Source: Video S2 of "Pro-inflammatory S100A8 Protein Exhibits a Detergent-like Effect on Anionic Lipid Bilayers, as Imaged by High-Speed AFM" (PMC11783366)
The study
The authors add purified S100A8 to artificial lipid bilayers of different composition and charge, with or without divalent cations, and test membrane integrity by dye leakage, electrochemical impedance and high-speed atomic force microscopy (HS-AFM). No cells are used.

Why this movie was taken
It is the zwitterionic membrane case, DOPC/cholesterol (6/4), formed by fusing vesicles onto mica. Calcium-free S100A8 is introduced into the fluid cell during imaging, to a final 10 µM, in 10 mM HEPES/NaOH buffer, pH 7.4, at 22 °C. This is a single-panel, label-free topography image; colour shows relative height, brighter being higher. In the first frame, the bright flat areas are lipid bilayer and the dark background is bare mica. No height scale is printed. Imaging was at one frame per 5 s, 200 × 200 pixels. The last frame's clock reads 00:22:25; the first frame shows no clock. Scale bar 300 nm.

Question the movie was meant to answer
What happens, if anything, to the membrane patches and the surrounding mica surface after S100A8 is added, where and when?

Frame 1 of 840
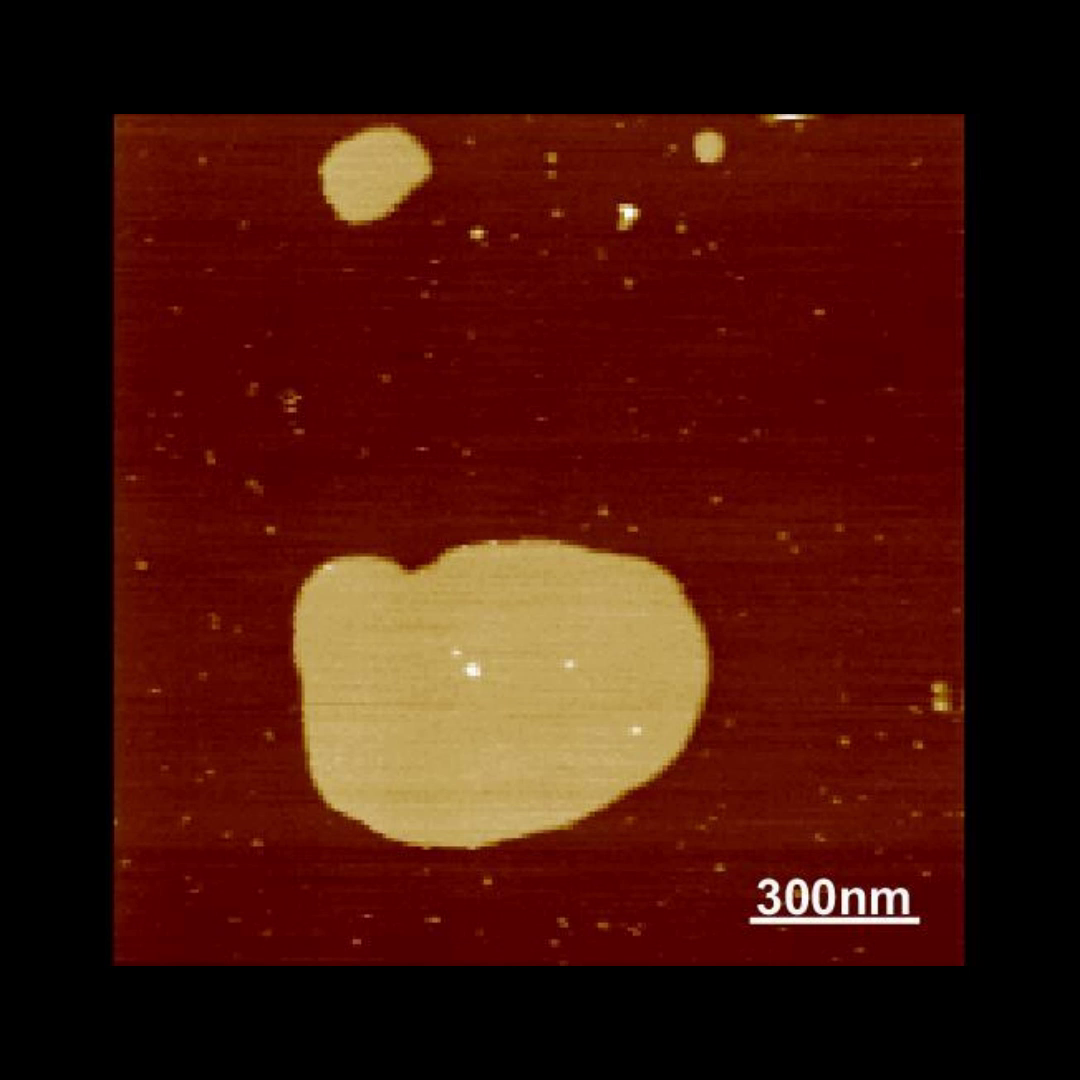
The system is a single lipid bilayer lying on mica, built from DOPC and cholesterol without cells or other membrane proteins. DOPC's headgroups carry no net charge, and its unsaturated tails keep the membrane fluid while cholesterol packs and stiffens it. Mica is negatively charged in water, so S100A8 has three possible places to act: the bilayer face, the patch rim, where lipids curve to hide their tails, and the exposed mineral. S100A8 is a small EF-hand protein that usually works as a dimer or with S100A9. Without calcium, the experiment asks whether it can bind, insert into or dismantle a neutral membrane, or whether it settles on the mica instead.

For now the membrane is intact. One patch about 700 nm across and two smaller ones have uniform height, with no visible pores or separated domains. Their mostly smooth outlines fit line tension, which shortens costly edges; the notch in the large patch is probably a remnant of vesicle fusion or a rim pinned by the mica. The few taller particles on the bilayer and the sparse specks on the mica may be leftover lipid or vesicles, or early protein; height alone cannot identify them. The mica is otherwise bare, giving a clear baseline for adsorption.

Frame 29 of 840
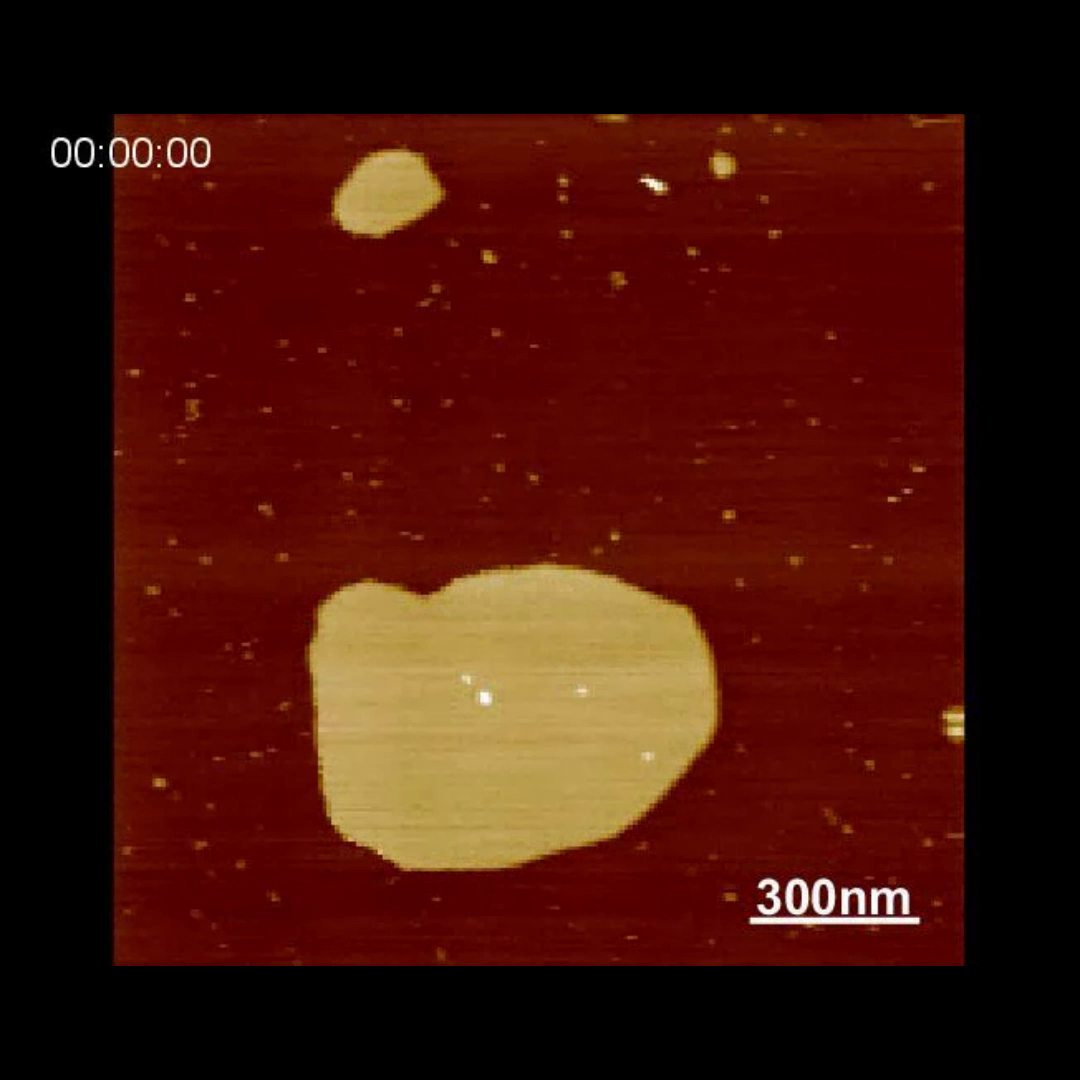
The membrane stays sealed, but its rims have begun to retreat, probably before S100A8 arrives: the clock has only just started here, most likely marking the addition. The large patch keeps its area for about the first 20 s, then loses roughly 3% over the 25 s before the clock, becoming more angular on its right side, while the smaller patches also shrink. The retreat starts as the scan is briefly unsettled, so someone may already be handling the fluid cell, or the scanning tip may be pressing harder. Smooth line-tension relaxation would round a rim without removing area, so faceting suggests that lipids leave between points pinned on the mica. This edge motion began before the nominal addition and cannot simply be credited to protein.

The bilayer interior is still uniform and pore-free. Its four tall particles keep their spacing, although objects riding freely in fluid DOPC should wander, so they are probably anchored, and leftover material is now more likely than early protein. The persistent notch also fits pinning. The mica remains sparsely specked, with no protein layer.

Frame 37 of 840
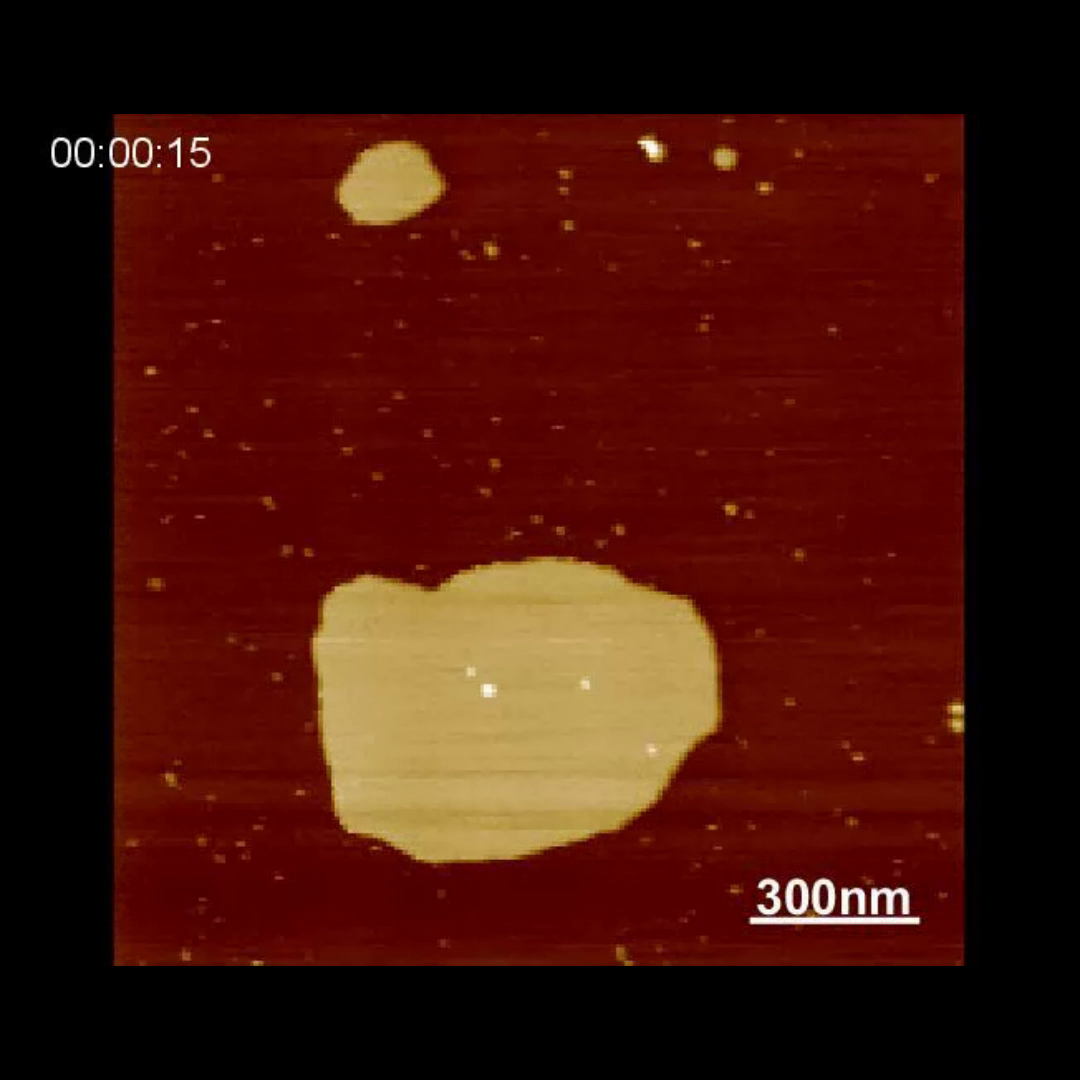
S100A8 is probably entering the fluid now, but it has not yet visibly changed the membrane. The tip briefly lost the surface around 5 s, as expected if liquid was injected, which supports the earlier reading of time zero. By 15 s the bilayer interior is still level and pore-free, and its four tall particles have kept their spacing, so they remain anchored.

Only the rim keeps moving. The lower right edge of the large patch has turned inward between corners that stay put, with smaller indentations at its upper right and lower left. Lipid is probably still being lost or shifted between pinned points. This continues the motion seen before, so the injection disturbance or the tip can explain it as well as protein.

On the mica, a few loosely held specks have gone and others have appeared, without clear net gain. Because mixing and diffusion to the surface take time, the missing protein layer does not yet show that S100A8 avoids either surface.

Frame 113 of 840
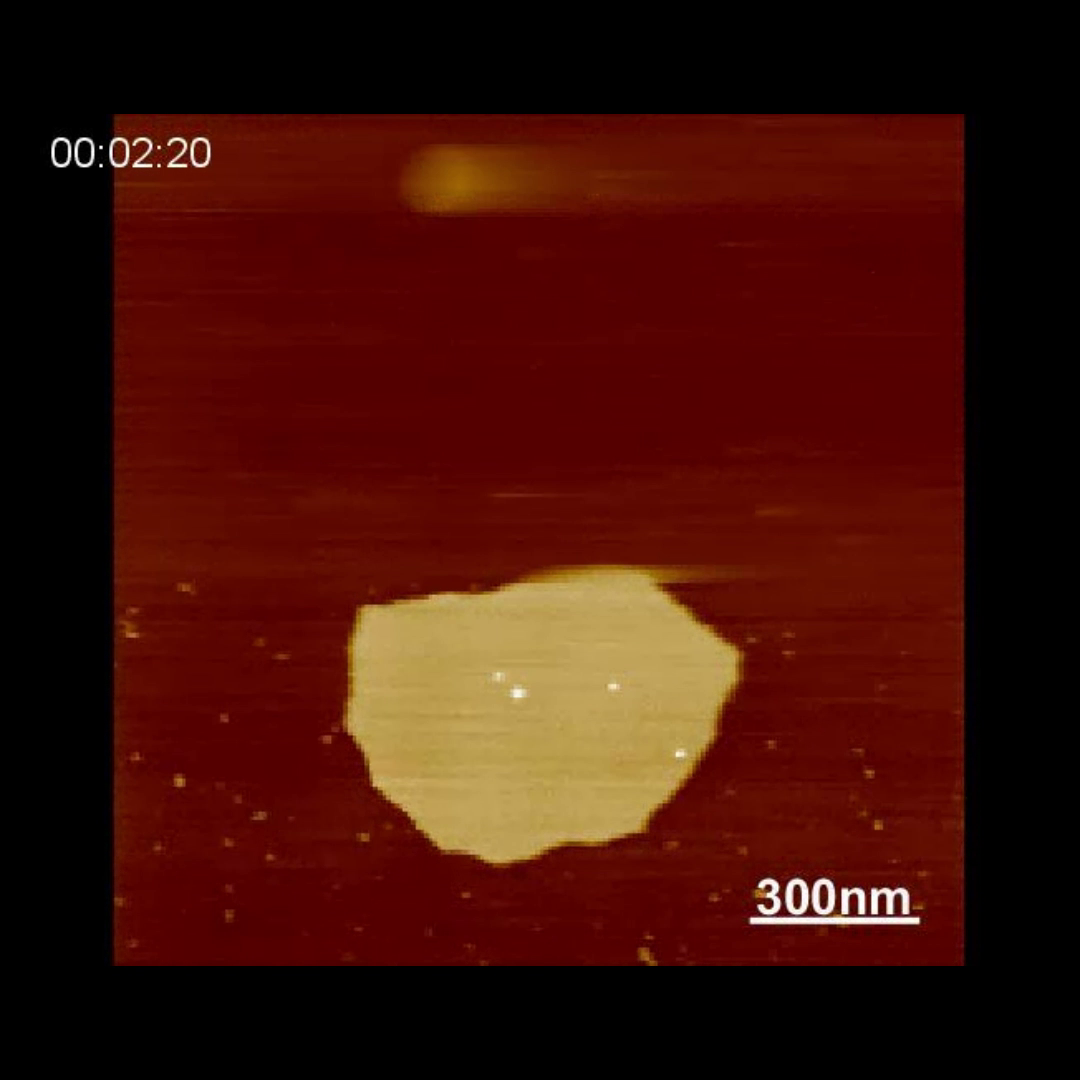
The membrane keeps losing lipid from its rims while its interior stays sealed. Relative to its four particles, which hold their spacing, the large patch has lost its lower corners and upper left lobe, about 12% of its area since 0:15. That lobe's retreat has nearly erased the notch, so rim pinning is temporary, not lasting as I suggested. The lower right corner gave way by about 55 s and the lower left by 1:40, each moving inward while neighbouring stretches held.

The smaller patches shrink proportionally faster: one narrows from about 190 to 130 nm and becomes rounder by 2:00, and the tiniest dwindles to a speck. That fits edge-driven loss, since small patches have more rim per area, perhaps helped by the tip. The large patch loses area at about the same pace as just before the clock, so the addition brought no visible acceleration. Edge attack by S100A8 remains possible, because a detergent-like peptide erodes neutral bilayers from their boundaries in other work [PMC12735085], but this movie does not require it.

At 2:20 the tip tracks the surface poorly over the upper field, so the blurred small patch and missing specks there are not real losses. Where tracking holds, neither bilayer nor mica carries a visible protein layer.

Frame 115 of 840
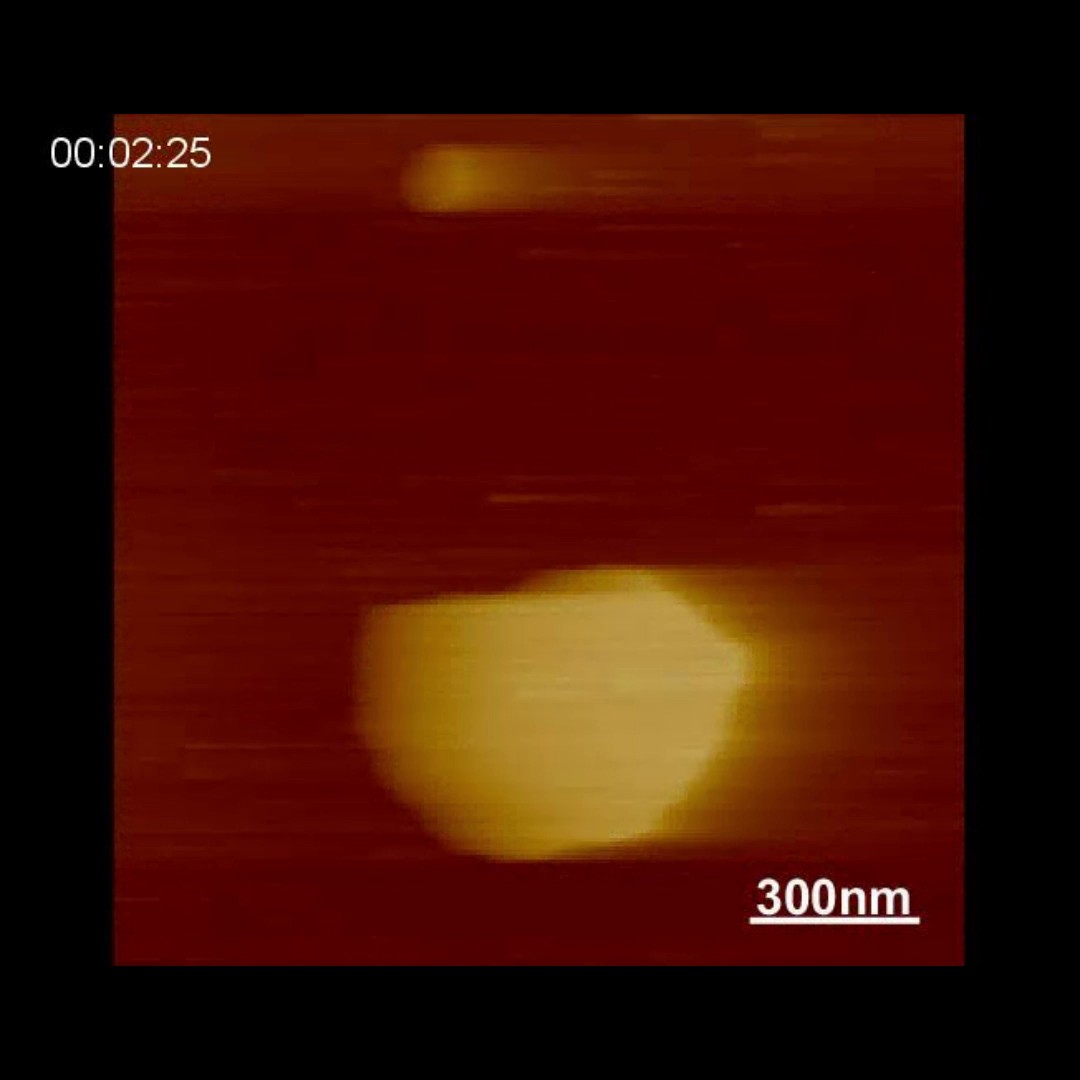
The membrane shows no change that can be trusted over these 5 s. The large DOPC/cholesterol patch is still on the mica, with the same right-hand corner and overall outline, so it has not detached or broken up. The poor tracking at 2:20 now affects the whole scan: the tip lags as it climbs onto and drops off the bilayer, smearing both rims. The softened left edge is therefore not thinning, and the missing particles and mica specks are not evidence of desorption. Small pores or a sparse protein layer would also go unseen here.

The cause is probably in the fluid or the cantilever, such as a feedback adjustment, or S100A8 already in the cell reaching the lever and shifting its oscillation. The complete loss of the surface at 5–10 s remains the likelier moment of addition, because here the surface is still followed, only sluggishly. Whether S100A8 has bound must be judged once sharp tracking returns, against the sealed bilayer and sparse mica at 2:20.

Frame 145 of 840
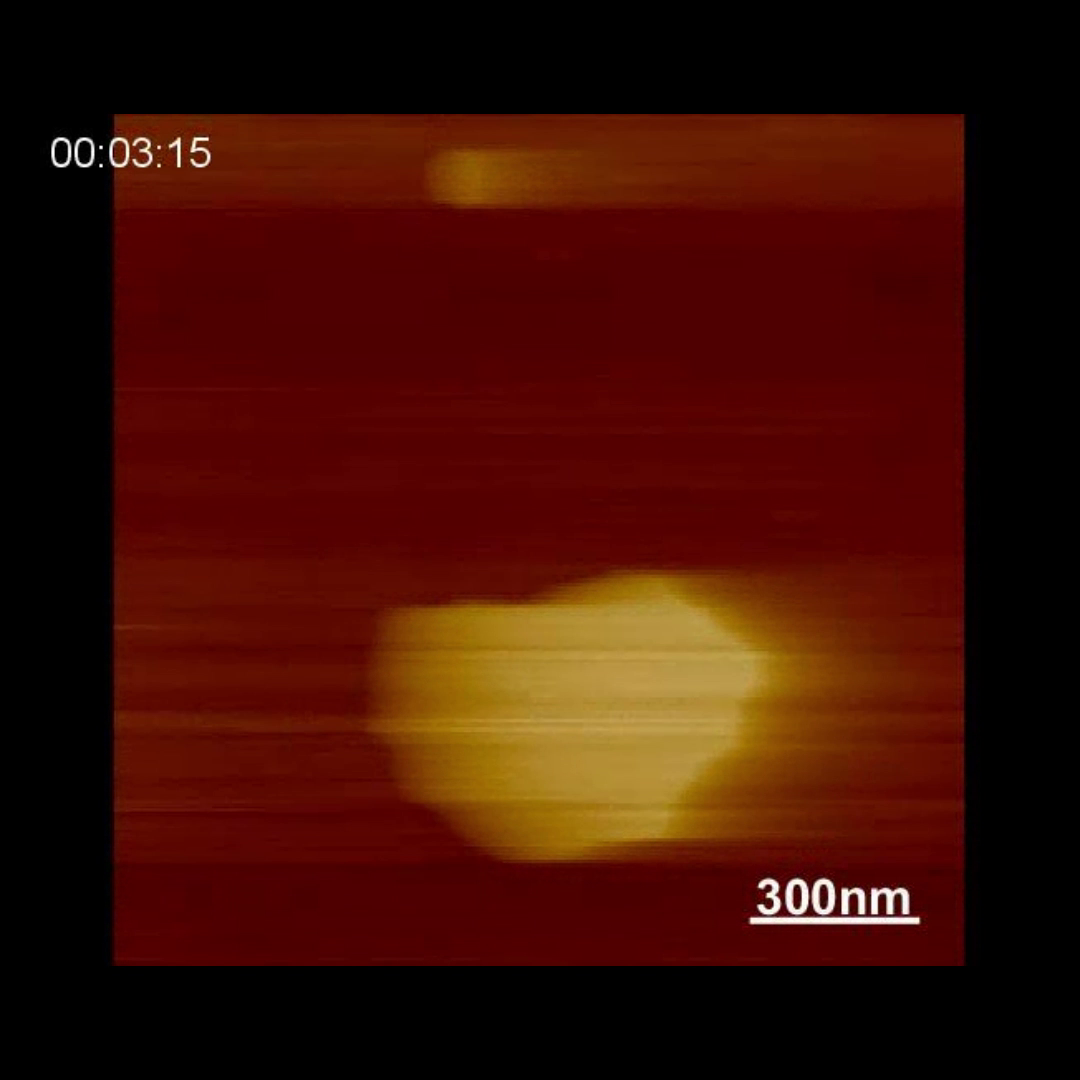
The large bilayer keeps losing or moving lipid at its rim without coming apart. Between 2:25 and 2:55 its lower right edge goes from nearly straight to concave while the corners on either side hold, and by 3:15 the lower left edge has a small indentation too. These bites persist from scan to scan and exceed the sideways drift, so they are probably real despite the poor tracking. They repeat the earlier pattern of retreat between temporarily pinned points. Because that pattern predates the clock, it is still not evidence of S100A8 attack. The small patch may be shrinking slightly, but its smeared rim makes this uncertain.

No large hole opens in the bilayer interior, though small pores could be hidden. The horizontal bands from 3:05 cross mica and membrane alike, so they reflect an unstable tip or fluid, not protein domains. The mica's streaks fade, but this cannot distinguish desorption from lost tracking, and a thin S100A8 layer remains untestable.

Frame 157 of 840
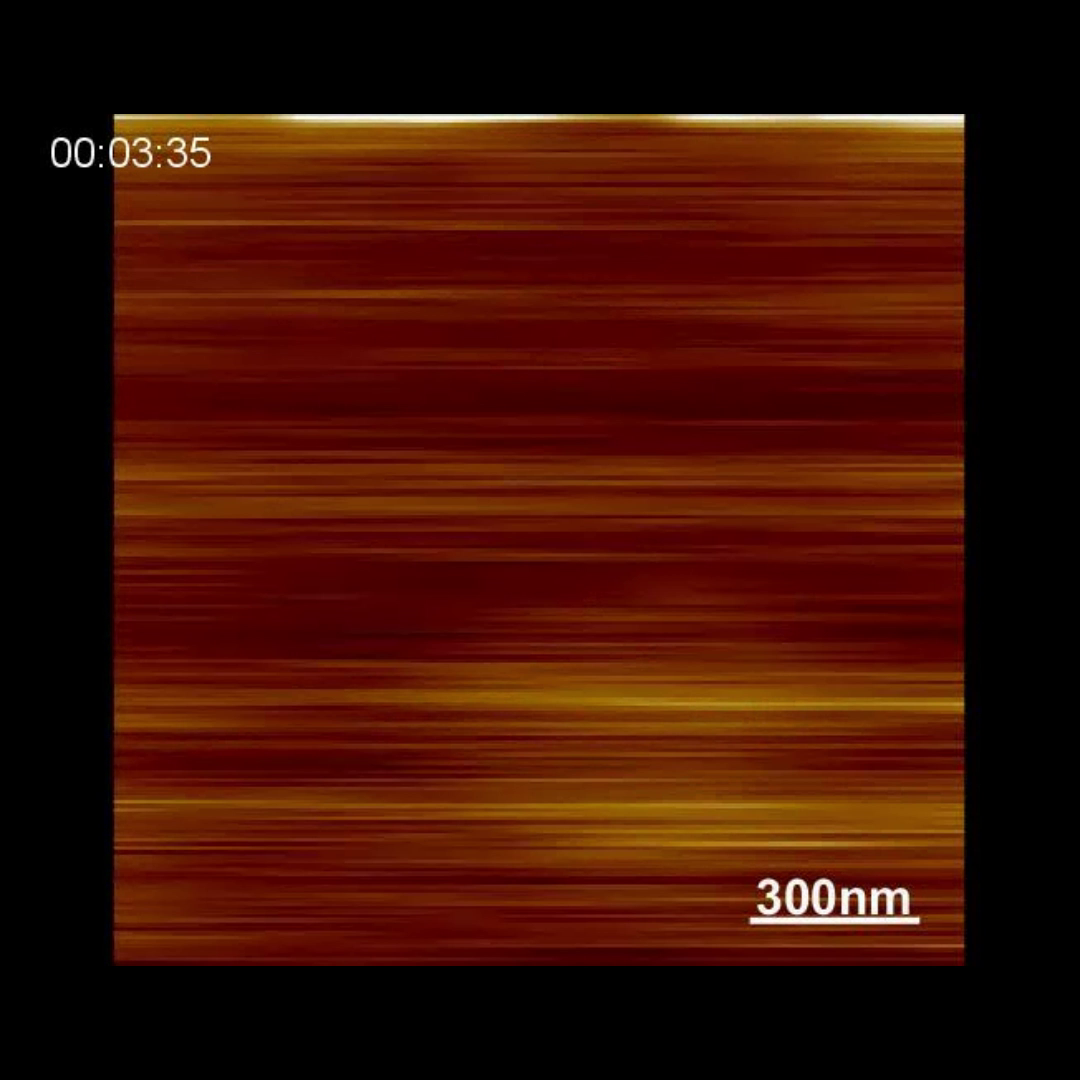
The membrane's state cannot be read for most of this interval, because the tip loses the surface. At 3:20 the large DOPC/cholesterol patch is still on the mica, its upper rim and right corner matching those at 3:15. Its apparent lower half vanishes along with the surrounding mica, so that is lost contact, not lipid dissolving. From 3:25 the streaks run across the whole field, and neither bilayer nor bare mineral can be told apart. By 3:35 a faint, broad rise has returned near where the large patch lay. It is probably the membrane barely tracked, but it has no rim to measure.

This disruption lasts longer than the one at 5–10 s but is no more complete, and the instability had been building since 2:20. It could be a retracted and re-approached tip as easily as another disturbance of the fluid, so it does not displace the start of the clock as the likely addition. Any binding or damage must be judged against the patch at 3:15.

